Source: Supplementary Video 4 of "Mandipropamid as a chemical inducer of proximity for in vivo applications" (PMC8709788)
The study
The authors work with small molecules that bring two engineered protein domains together inside living cells, and use fluorescent fusion proteins to follow where the partners are. One such system uses the plant hormone abscisic acid (ABA), which makes the receptor domain PYL bind the receiver domain ABI.

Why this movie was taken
It tests a second compound, revABA (PANMe, a synthetic ABA-receptor ligand), on cells already treated with ABA. COS-7 cells transiently express TOM20-mCherry-PYL, which is anchored on the outer mitochondrial membrane, and eGFP-ABI, which is cytosolic without ABA. Cells were kept in 200 nM ABA for 2 h beforehand to recruit eGFP-ABI to mitochondria, then imaged in medium still containing 200 nM ABA. revABA (10 µM) was added at 0 min. One greyscale panel, taken to be the eGFP-ABI signal (the channel is not labelled); the microscope type is not stated for this movie. The printed clock runs from 0.0 to 19.5 min over 40 frames, about 0.5 min apart. Scale bar 10 µm.

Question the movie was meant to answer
Does the distribution of eGFP-ABI in the cell change after revABA is added while ABA is still present, and if so, how and over what time?

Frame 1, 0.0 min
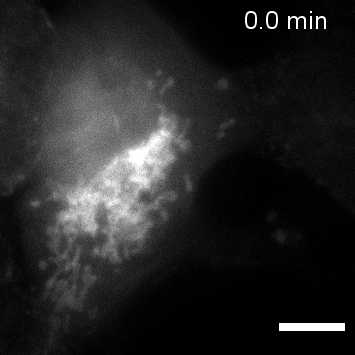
The cell is holding eGFP-ABI on its mitochondria through a plant hormone switch. TOM20-mCherry-PYL places the receptor domain on the cytosolic face of the outer membrane. In plants, ABA enters the PYL pocket and a gate loop closes over it, creating the surface that ABI grips. ABA thus stabilises the pair without a covalent link, so each tether lasts only as long as its complex and free ABI can rebind while ABA occupies the receptors. revABA is about to test that hold. PANMe is known as a 4′-modified ABA analogue that binds PYL but blocks the insertion of a conserved tryptophan of the ABI-type phosphatase, without agonist activity of its own [PMC7509701]. At 10 µM it outnumbers ABA fifty to one, so ABI should disperse as existing complexes fall apart.

At time zero the recruited state is clear. eGFP-ABI outlines a dense, tangled mitochondrial network packed against one side of what is probably the nucleus, with thinner threads and isolated mitochondria reaching outward. A weaker, diffuse signal fills the nuclear region and surrounding cytoplasm. Part of it is probably ABI inside the nucleus, out of reach of PYL on mitochondria: in a cell from another movie of this study, eGFP-ABI fills the nucleus around dark nucleoli and mostly stays there for 2 min while the cytosol loses nearly half its signal to mitochondria. Excess over PYL and out-of-focus light may add to it. Neighbouring cells are much dimmer, as expected from uneven transient expression. PYL itself is not shown, so the mitochondrial identity rests on shape and the construct's design.

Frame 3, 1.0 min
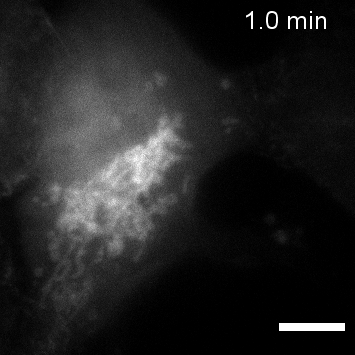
The mitochondria are probably already losing some eGFP-ABI, though most of it is still tethered. Within the first minute the network dims in both half-minute steps, most clearly in the dense perinuclear mass, whose brightest patch fades, while the threads stay sharp enough to trace. A start this early would require revABA to cross the plasma membrane and reach PYL within tens of seconds, which is plausible: in another movie of this study a different small ligand makes ABI outline mitochondria by about 18 s. It would also require some PYL–ABA–ABI complexes to be opening on that timescale, because a competitor for the pocket can mainly block re-formation once ABA has left.

Not all of the dimming is release. The mass loses about 14% of its brightness, but the dim neighbours lose about 11%, so a field-wide fade such as bleaching or a small focus shift explains much of it. The telling sign is the cytoplasm away from the mitochondria, which nearly holds its brightness through that fade and so gains relative to everything else, as expected if freed ABI is spreading into it. Individual mitochondria also shift and bend, as they do in living cells, so local brightness changes partly reflect movement.

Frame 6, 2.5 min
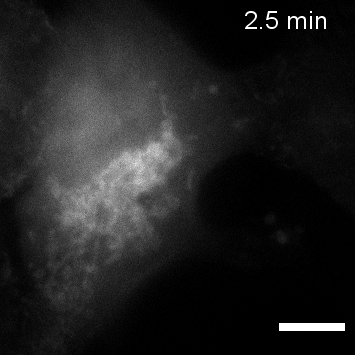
The mitochondria keep losing eGFP-ABI, and the cytosol is now gaining it, which makes release the best explanation. Over these 90 seconds the perinuclear mass dims by about 13% and the outlying threads lose contrast alike, while cytoplasm away from the mitochondria brightens by about 4–7% even though the dim neighbours fade by about 6%. Bleaching should dim both pools, so opposite changes point to ABI leaving the membrane and spreading through the cytosol. The nuclear region dips only slightly, less than the neighbours. A focus shift could still account for part of the softer threads.

Because the loss has no obvious starting point or front, revABA has probably spread throughout the cell already. The pace would then be set by how fast complexes open and how often freed ABI is recaptured by PYL still holding ABA. The mitochondria themselves remain a connected network, and a thin one now reaches from the mass along the nuclear edge, so the tether is weakening without the organelles visibly breaking up.

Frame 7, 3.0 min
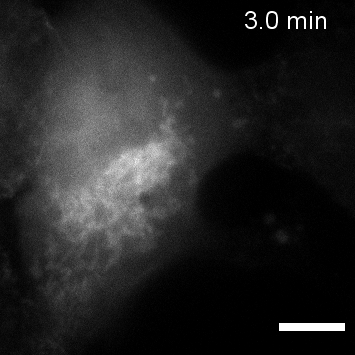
The mitochondria still hold much of their eGFP-ABI, and release continues through this half minute beneath a brightening that affects the whole field. The perinuclear mass looks slightly brighter than before, but dim neighbours and the outlying cytoplasm brighten by about 13–16% and the nuclear region by about 12%, against only 8–9% for the mass. Since unrelated cells share the rise, it probably comes from illumination or focus rather than recapture. Relative to the diffuse pool, the mass has slipped again by about as much as in earlier half minutes, so complexes are probably still opening at a similar pace.

The mitochondria also change arrangement. The thin one along the nuclear edge loses its sharp outline and becomes fainter and patchier, the gaps in the mass change shape, and a small spot appears near the nuclear region. Mitochondria moving along the cytoskeleton, or a slight focus change, could explain this without any unbinding, so the faded thread is weak evidence for local ABI loss.

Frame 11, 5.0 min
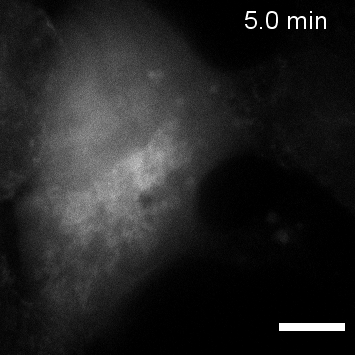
The mitochondria lose more of their eGFP-ABI over these two minutes, and the cytosol visibly takes it up. The dense perinuclear mass dims step by step, its lead over the nuclear region shrinks by about a third, and its threads merge into a hazy patch. Meanwhile cytoplasm well away from the network is about a fifth brighter than at time zero, although the dim neighbours are about a tenth dimmer, so the freed ABI can now be seen in the pool it joins. Such a gradual shift fits complexes opening one by one, with revABA probably occupying more of the emptied PYL pockets so that fewer freed ABI molecules are recaptured.

Gaps between the threads also become less distinct, as expected if untethered ABI fills the cytosol around them, but defocus would blur them too. Against defocus as the whole cause, a small round compartment beside the mass keeps a fairly clear dark outline; it excludes eGFP-ABI and may be a vacuole or lipid droplet. The mass still stands above its surroundings, so release is incomplete.

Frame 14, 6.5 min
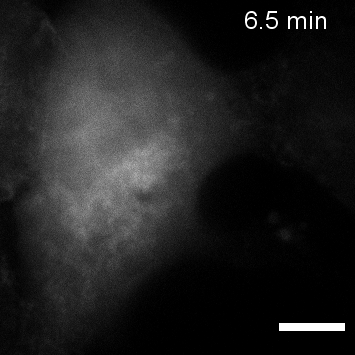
The mitochondria give up more eGFP-ABI, and bound and free pools are approaching the same brightness. The perinuclear mass fades over successive half minutes, and its lead over the nuclear region shrinks further. The dim neighbours fade by a similar 8%, so part of this is field-wide, but the outlying cytoplasm keeps its brightness through it and therefore still gains share. There is no sudden drop. That fits PYL–ABA–ABI complexes opening at their own pace, with revABA probably taking most emptied pockets and the remaining ABA supporting fewer recaptures.

Threads in the outer cytoplasm have largely merged into haze, and the small spot near the nuclear region shifts and then disappears. If the spot was a mitochondrion, it may have lost its ABI or moved out of focus. The round compartment beside the mass now looks flatter and somewhat softer, so defocus may add to the blur, but it cannot by itself explain cytoplasm that holds its brightness while the network fades.

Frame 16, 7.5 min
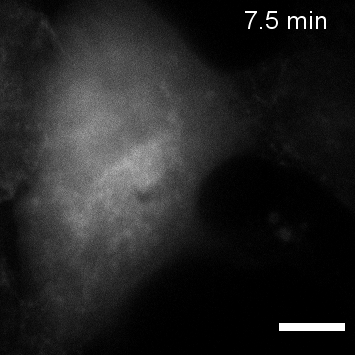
The mitochondria continue to release eGFP-ABI over this minute, and the pool is now mostly diffuse. At 7.5 min the whole field brightens at once, with the dim neighbours up by about 15% and the nuclear region by about 11%, while the perinuclear mass gains only about 4%. Set against the diffuse pool, the mass has therefore lost roughly a quarter of its remaining lead, and few threads can be resolved inside it. The steps are becoming smaller as fewer complexes are left to open and the remaining ABA still lets some PYL recapture ABI.

The leftover brightness need not all be tethered protein: free ABI also looks brighter where the cytoplasm is thick, as it often is beside a nucleus. The mass now meets the nuclear region along a cleaner edge, and a faint thread and spot show near that region's far side, so a little ABI probably remains on some mitochondria. The nuclear region slowly gains share of the cell's signal. Cytosol above and below the nucleus can account for part of that, and freed ABI may also be entering it; at roughly 60 kDa, eGFP-ABI would probably pass nuclear pores only slowly.

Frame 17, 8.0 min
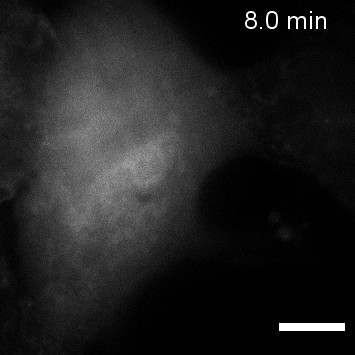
The cell shows little further release of eGFP-ABI in this half minute. The perinuclear mass dims by about a tenth, but so do the diffuse pool over the nuclear region and the neighbouring cells, and the mass keeps nearly the same modest lead over its surroundings. Unbinding should lower the mitochondrial signal without dimming the free pool. The shared loss simply takes back the field-wide brightening seen at 7.5 min, so it reflects a brief illumination or focus change rather than bleaching or ABI leaving the membrane.

The edge facing the nuclear region softens again and the faint thread on its far side fades. What remains beside the nucleus is probably a mixture of ABI still held or recaptured by ABA-bearing PYL and free ABI in thick cytoplasm, which this channel alone cannot separate.

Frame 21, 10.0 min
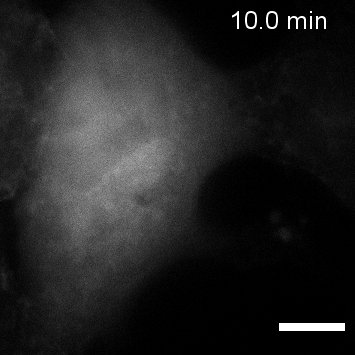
The mitochondria have lost more eGFP-ABI over these two minutes, and the cell is nearing an even cytosolic distribution. The perinuclear mass becomes smoother, and its mottled texture fades until almost no threads can be traced. The field as a whole brightens slightly, but the mass gains less than the diffuse pool, and its lead over the nuclear region falls by about two fifths. In absolute terms the loss is slower than in the first five minutes; as a fraction of what remains it keeps a similar pace. That fits a shrinking number of PYL–ABA–ABI complexes, each opening independently, with revABA probably holding most pockets even though ABA is still present.

The small dark compartment beside the mass stays distinct at nearly the same contrast, so defocus alone is unlikely to explain the lost texture. It probably now stands out as a volume that free eGFP-ABI cannot enter. The mass still slightly outshines its surroundings, but with so little thread-like structure left, thick cytoplasm full of free ABI may explain more of that brightness than tethered protein does. A small bound fraction remains likely.

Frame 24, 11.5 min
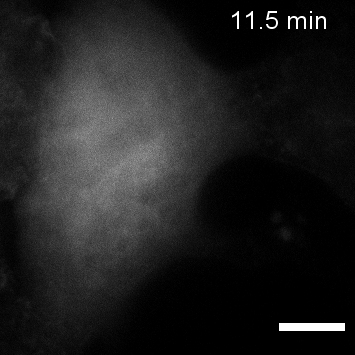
The cell is close to a steady, mostly cytosolic distribution of eGFP-ABI, with a small further release from the mitochondria. The perinuclear mass fades and its edge toward the nuclear region softens, so its lead over the diffuse pool is now slim, and no threads can be followed inside it. With few complexes probably left to open, losses should now be this small. ABA remains in the medium, so the lack of visible return to the mitochondria suggests that revABA is keeping most PYL from recapturing ABI.

Most of the dimming seen here is not unbinding, because the diffuse pool and neighbouring cells dim by nearly as much, about a tenth. Only the small extra loss from the mass points to release. The outlying cytoplasm has now gained nearly all the share of the cell's signal that it seems likely to gain. The dark compartment beside the mass also blurs progressively until it is barely visible. It has probably moved out of the focal plane, since small bright spots in a dim neighbour stay as sharp as before.

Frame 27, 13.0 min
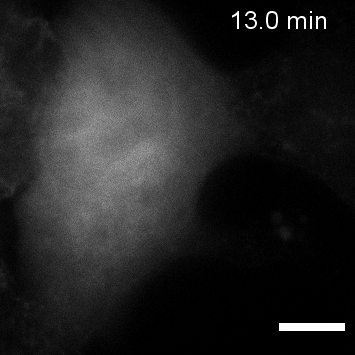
The cell holds a mostly cytosolic distribution of eGFP-ABI, and the last traces of a perinuclear excess are fading over these 90 seconds. The mass gains less than the nuclear region as the field brightens slightly, so its already slim lead falls by about half, to a few percent. Its soft bands shift, but no thread appears among them. The outlying cytoplasm no longer gains, so any further release is small. Few PYL–ABA–ABI complexes probably remain to open, and any that re-form under the continuing ABA are too few or too short-lived to rebuild a visible network, as expected if revABA keeps most pockets occupied.

Fine structure at the margin of a dim neighbouring cell becomes sharper by 13.0 min, while the bright cell still shows no traceable mitochondrial threads. This weakens defocus as the whole explanation for the lost network, although the two cells may lie at different heights. The slim perinuclear excess fits free ABI in thick cytoplasm, perhaps with a small tethered remainder.

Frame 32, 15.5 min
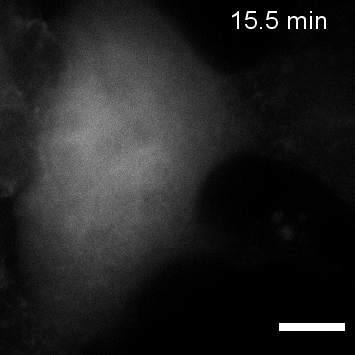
The cell keeps its eGFP-ABI in the mostly cytosolic distribution it had reached, with no return to mitochondria over these 2.5 minutes. The perinuclear mass loses its last few percent of lead and now matches the nuclear region, a change too slow and small to assign to release alone. The soft perinuclear bands blur, re-form and shift slightly from one half minute to the next, but none resolves into a thread, and the mass is now hardly more textured than the nuclear region. The bands are more likely uneven cytoplasmic thickness or organelles that exclude free ABI than a rebuilding network.

The persistence is informative because ABA is still in the medium. Complexes can presumably still form, so the steady level in the outlying cytoplasm suggests that revABA occupies most PYL pockets and leaves few tethers at any moment. The cell also keeps nearly all its brightness relative to its neighbours, which argues against membrane leakage or rapid degradation of ABI during this interval. Fine detail stays visible in the dim neighbours, so a general loss of focus remains an unlikely full explanation for the missing network, though a difference in height between cells is not excluded.

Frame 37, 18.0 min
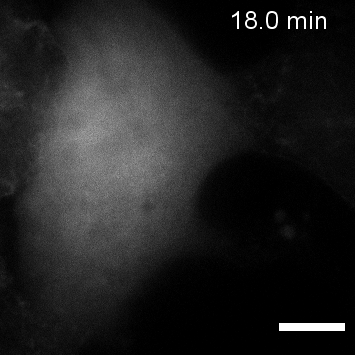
The cell still keeps eGFP-ABI mostly cytosolic, with no return to mitochondria for another 2.5 minutes in the presence of ABA. The soft perinuclear bands change in contrast, but none becomes a thread. The nuclear region now outshines the perinuclear mass by several percent, while the outlying cytoplasm changes little. Residual unbinding may contribute, but freed ABI slowly entering the nucleus would also produce a late gain there; this is a guess, because cytosol above and below the nucleus is seen through it.

A small dark compartment near the perinuclear mass is faint at first and then increasingly distinct from about 17 min. It is probably the vacuole or lipid droplet seen earlier, moving back into focus, and it stands out because free eGFP-ABI fills the cytosol around it but cannot enter. Because it lies within the bright cell itself, it partly answers the worry about height differences between cells: fine structure can be resolved here, yet no mitochondrial network appears. Mitochondria at another depth, or a small tethered remainder, are still possible.

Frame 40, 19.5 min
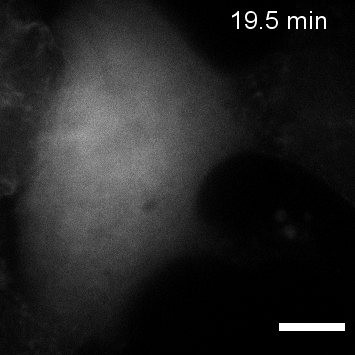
The cell ends the movie with eGFP-ABI still mostly cytosolic: over these last 90 seconds there is no clear further release and no return to mitochondria. The perinuclear bands only flicker in contrast. The dark compartment beside them stretches from a round spot into an oval about 2 µm long, still excluding free ABI. That shape makes a single lipid droplet less likely than I suggested; a vacuole, two adjoining vesicles or even a mitochondrion stripped of ABI could look like this.

Across the movie, mitochondria lost about half of their visible eGFP-ABI by 3–4 min, about three quarters by 8 min and most of the rest by about 12 min, and regained none afterwards despite continuing ABA. The outlying cytoplasm gained signal over the same minutes, while the cell's total stayed nearly constant relative to its neighbours, so ABI moved rather than vanished. This fits revABA occupying PYL and blocking recapture as complexes open, though pocket competition is inferred, not seen. With one bright cell, no PYL channel and no untreated control here, a small tethered remainder and the exact rate stay partly unresolved.

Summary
TOM20-mCherry-PYL displays PYL on the outer mitochondrial membrane, and ABA makes it hold eGFP-ABI there. Each tether is reversible, lasting only while complexes persist or re-form. At 0.0 min eGFP-ABI outlines a dense perinuclear mitochondrial network and scattered outlying mitochondria. After revABA is added, the network fades without a front, smoothly and with a half-time of about 3–5 min. Roughly half of its visible excess has gone by 3–4 min and about three quarters by 8 min; most of the rest goes by about 12 min. Apparent pauses near 3.0 and 7.5 min are field-wide brightness steps shared by neighbouring cells, not stops in release. There is no return to 19.5 min despite continuing ABA.

Cytoplasm away from the network gains signal as the mitochondria lose it: by 5 min it is about a fifth brighter, although dim neighbours have faded, and its share of the cell's signal rises by about half by 11 min. The cell's total stays nearly constant relative to its neighbours, so this is redistribution. The likely mechanism is that revABA occupies PYL and blocks recapture as complexes open. PANMe is known to bind PYL while blocking its phosphatase partner [PMC7509701], but competition is inferred here, because neither PYL nor ligand occupancy is visible.

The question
Yes: in this cell eGFP-ABI moves from mitochondria to a diffuse, mostly cytosolic pool while ABA is still present. Redistribution is detectable within the first 1–3 min, about three quarters complete by 8 min and nearly complete by about 12 min. The 0.0, 3.0 and 8.0 min frames show the release, and 13.0 and 19.5 min show that it persists.

The movie answers the distribution and timing clearly for one cell, but the cause only partly. It has no vehicle control, mitochondrial channel or replicate cells here. Bleaching and focus cannot readily explain the cytoplasmic gain, though they limit rate estimates and could hide a small tethered remainder.

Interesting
First, outlying mitochondria and the perinuclear mass lose ABI with similar half-times, about 3.4 and 3.8 min by their thread contrast. This could mean that complex lifetime and recapture, rather than drug spread, set the pace. Moderate confidence, since mitochondria also move. Varying revABA dose and PYL expression, with per-mitochondrion tracking in the mCherry channel, would test it.

Second, the nuclear region keeps gaining share of the cell's signal to 19.5 min, after the outlying cytoplasm has levelled off at about 11 min. Freed ABI may be entering the nucleus slowly; in another movie of this study eGFP-ABI fills the nucleus and mostly stays there while the cytosol is depleted. Low to moderate confidence, since cytosol over the nucleus and changes in cell shape could contribute. Confocal sections with a nuclear marker would test it.

Third, the dim neighbour beside the nuclear region keeps fine, lacy structure to 19.5 min while the bright cell becomes smooth. It could be membrane folds or autofluorescence, or ABI retained where expression is low. Low confidence. Untransfected cells and mCherry imaging would distinguish these.

Fourth, a dark compartment beside the mass persists, fades from view around 13 min, and ends oval. It probably excludes eGFP-ABI and could be a vacuole, adjoining vesicles or a mitochondrion stripped of ABI. Moderate confidence in exclusion, low in identity. Confocal stacks with lipid, lysosome and mitochondrial-matrix markers would identify it.

